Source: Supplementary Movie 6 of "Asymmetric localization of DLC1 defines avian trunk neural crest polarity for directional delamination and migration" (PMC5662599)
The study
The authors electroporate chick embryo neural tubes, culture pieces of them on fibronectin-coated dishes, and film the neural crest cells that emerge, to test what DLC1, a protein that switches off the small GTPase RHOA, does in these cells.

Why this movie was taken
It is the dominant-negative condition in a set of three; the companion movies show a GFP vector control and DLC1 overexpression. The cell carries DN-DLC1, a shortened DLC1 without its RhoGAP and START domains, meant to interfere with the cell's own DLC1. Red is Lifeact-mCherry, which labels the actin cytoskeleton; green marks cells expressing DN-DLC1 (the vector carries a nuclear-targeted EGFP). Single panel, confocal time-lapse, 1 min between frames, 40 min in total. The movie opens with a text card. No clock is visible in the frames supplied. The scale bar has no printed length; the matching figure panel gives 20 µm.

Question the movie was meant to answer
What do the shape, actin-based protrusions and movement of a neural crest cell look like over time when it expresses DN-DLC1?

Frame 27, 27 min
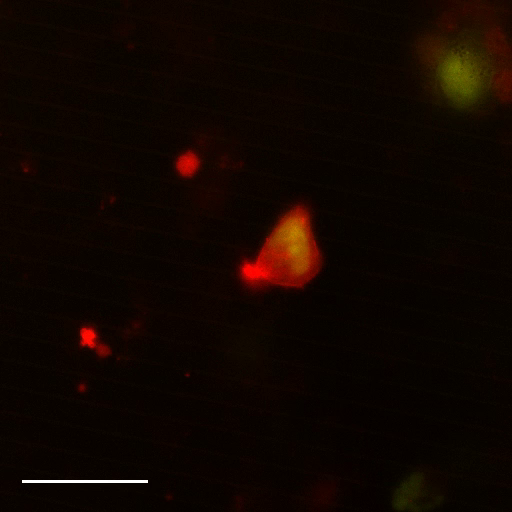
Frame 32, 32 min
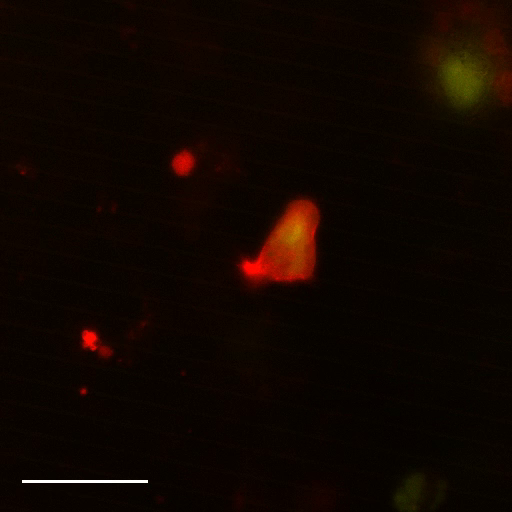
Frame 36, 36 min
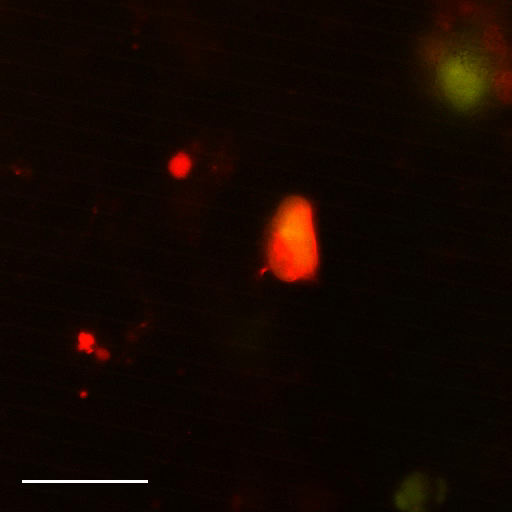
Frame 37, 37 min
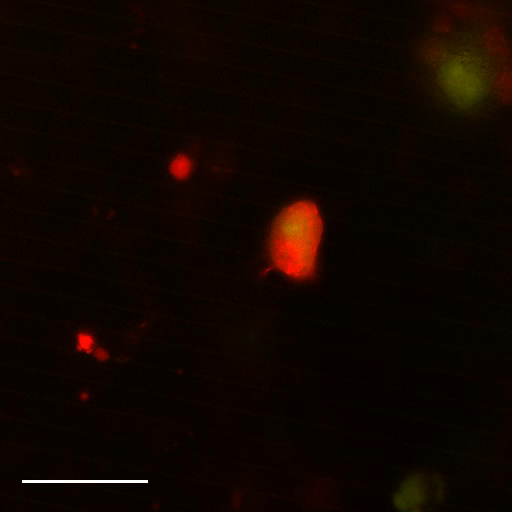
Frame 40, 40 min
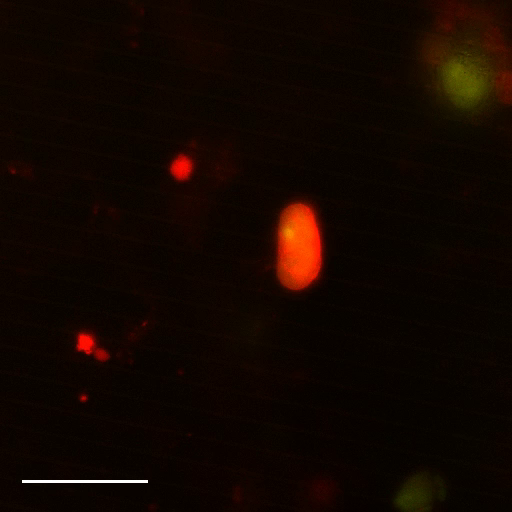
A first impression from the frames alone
Smooth lobes swell alternately at opposite ends, as in a pole-to-pole cortical oscillation. Frames: the end beyond the nucleus is swollen at 32 min, the base at 33 min, the far end again at 34 min and the base again at 35 min. Each lobe is smooth, actin-poor and filled with EGFP. Strict alternation is not what independent, random blebs would give. Knowledge: cells with high cortical contractility can oscillate as cytoplasm is driven between two competing cortical regions. Inference: the DN-DLC1 cell may enter such a regime, with a period near 2 min or shorter. Only about two cycles are visible and sampling at 1 min could alias a faster rhythm.

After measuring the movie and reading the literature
Opposite cell ends bulge in turn before rounding
In one filmed neural crest cell carrying the DLC1-blocking construct, smooth bulges appeared in turn at two opposite ends just before it let go and rounded up, while a green protein held in the nucleus spread through the cell.

The reader's observation holds for the single cell on film (1 of 1 DN-DLC1 Lifeact cells, four large lobes). It was not repeated in the one other DN-DLC1 cell, and the tests that would establish an oscillator cannot be run on this material.

A neural crest cell expressing DN-DLC1 sits for half an hour as a teardrop held by an actin-rich tip. A smooth lobe then bulges from the upper end in frame 32, the base in 33, the upper end in 34 and the base in 35. Base area changes direction on every frame from 27 to 36, and changes at the two ends mirror each other (r -0.95 to -0.97 over 28-35). No rigid shift explains it. A scan over windows gives p 0.015.

Several measurements restrain this. The far end is not strictly alternating from 29 to 32. Frames 31-36 alone give p 0.037, and including 37-40 removes the effect. The ends are mildly anti-correlated early too, about -0.5; what changes late is mainly size, about fivefold. The long axis misses the effect, so the ends are those of the broad cell body, not the tip and its opposite.

Near-constant projected area and centroids that follow the lobes suggest cytoplasm squeezed from one weak cortical site to the other, as pressure-coupled blebs do. That is inference: there is no myosin or membrane label, and 2 min, 40 s and 24 s rhythms look alike at this sampling. Chance blebs or a bleb circling the cell remain possible.

The reader missed that the EGFP in the lobes is new in the cytoplasm. The bright-to-dim green ratio is about 9 until frame 30 and 3.3 by frame 33, with total green about constant. Green spread, large lobes, tip release and rounding fall within about six minutes. Mitotic entry, early death or nuclear rupture could each do much of this, so DN-DLC1 cannot be credited alone.

Control and DLC1 cells show no such lobes in the frames viewed, though the control's largest end change comes near the main movie's weakest axis. The other DN-DLC1 cell makes round lobes, mostly on one side, without opposite-end coupling.

The paper reports DN-DLC1 blebbing and cites this movie. Fig. 4a samples every 10 min and skips the lobed phase. Pressure imbalance between cell halves with relieving blebs is known in dividing cells, and rounding with retraction fibres in detaching interphase cells. What remains is one cell, a new case of a known kind. Seconds-scale imaging with myosin, membrane and chromatin markers in many cells would decide.

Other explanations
1. Independent random blebs, probability 0.2. For: with two favoured sites, four alternating frames have chance 1/8 (arithmetic); 31-36 alone gives p 0.037; Movie 9 lobes wander. Against: base changes direction on every frame 27-36; scan p 0.015.
2. A bleb travelling round the cell, aliased at half-turn, probability 0.12. For: an eastward bulge in 29-30 and a leftward out-of-focus lobe in 38; Movie 9 lobes hop around one side. Against: no intermediate position caught in 32-35.
3. Rocking, jitter, focus or display change, probability 0.05. Against: thresholds agree, debris does not mirror the lobes, rigid shift explains little. Gain jumps at 36 and 38-40 are real but outside 32-35.
For the green spread, a rival is that rounding or focus change blurs nuclear light over the cytoplasm. Against: lobe edges stay sharp, and green in the red-saturated tip region rises 3.7, 5.4, 6.7, 8.6, 10.9 in frames 30-34; but the tip region itself changes shape. Nuclear release is my reading at 0.85.
Upstream causes, not exclusive: mitotic entry (for: green release, rounding, thin retraction fibres; against: bright green patch persists to frame 40, ovoid shape, blebs); death or photodamage (for: blebs, leak, detachment; against: no fragmentation seen, but the film ends); DN-DLC1-driven RHOA rise alone (for: the paper's FRET; against: about 30 min on film without large lobes).

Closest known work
Nearest opened: PMC8065111 (passages), on dividing HeLa cells; cites Sedzinski 2011 for unequal pressure between the two cell halves and for polar blebs that relieve it. Same: opposite-end pressure imbalance and blebs. Differs: cytokinesis. What is left as new: only a single neural crest cell showing brief end-to-end alternation, with a green leak at the same time, before detachment.
PMC4328143 (opened at passages): raised myosin II contractility gives larger blebs and stable-bleb cells. Differs: zebrafish progenitors, one stable bleb, no alternation in passages read.
PMC10165398 (opened at passages): interphase rounding after partial loss of adhesion, with retraction fibres, ROCK and myosin. Same: detachment sequence. Differs: conditions chosen to avoid blebbing.
PMC8982894 (opened at passages): periodic cortical waves in mouse blastomeres; differs in travelling round the cell.
Abstract only: PMC12404997 and preprint PMC10802709, anillin at the poles of confined cells and, in the preprint, Ect2 leaving the nucleus on envelope rupture, a lead only; PMC6391022, blebs grow by redistribution at constant volume; PMC2577655, Rho/ROCK restrains neural crest delamination.
Recalled and not found by search, leads only: Paluch 2005 shape oscillations, Sedzinski 2011 directly, Costigliola 2017 RhoA and periodic cortical contractions.

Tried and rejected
Rigid shift, threshold choice and gain change as causes of the lobes in 32-35: rejected. Long-axis (PCA) measurement of the main movie: weak (coherence 0.64, r -0.04); vertical and perpendicular axes detect it (0.86 and 0.77), so the axis is not tip-to-nucleus, and the choice of axis was made after seeing the film. Coherence alone as a discriminator: dropped, because early frames of the same movie reach 0.53-0.64 and the DLC1 cell 0.57; size separates them better, though the control's largest value (2.5-2.6%) nearly meets the main movie's PCA value (2.6%). Two-frame test on Movie 9: dropped as a test of a 2 min rhythm because of 38 s sampling. Green ratio in Movies 4 and 5 (75-162, one value 16.6 in Movie 4): black levels differ, not comparable. First segmentation script failed.

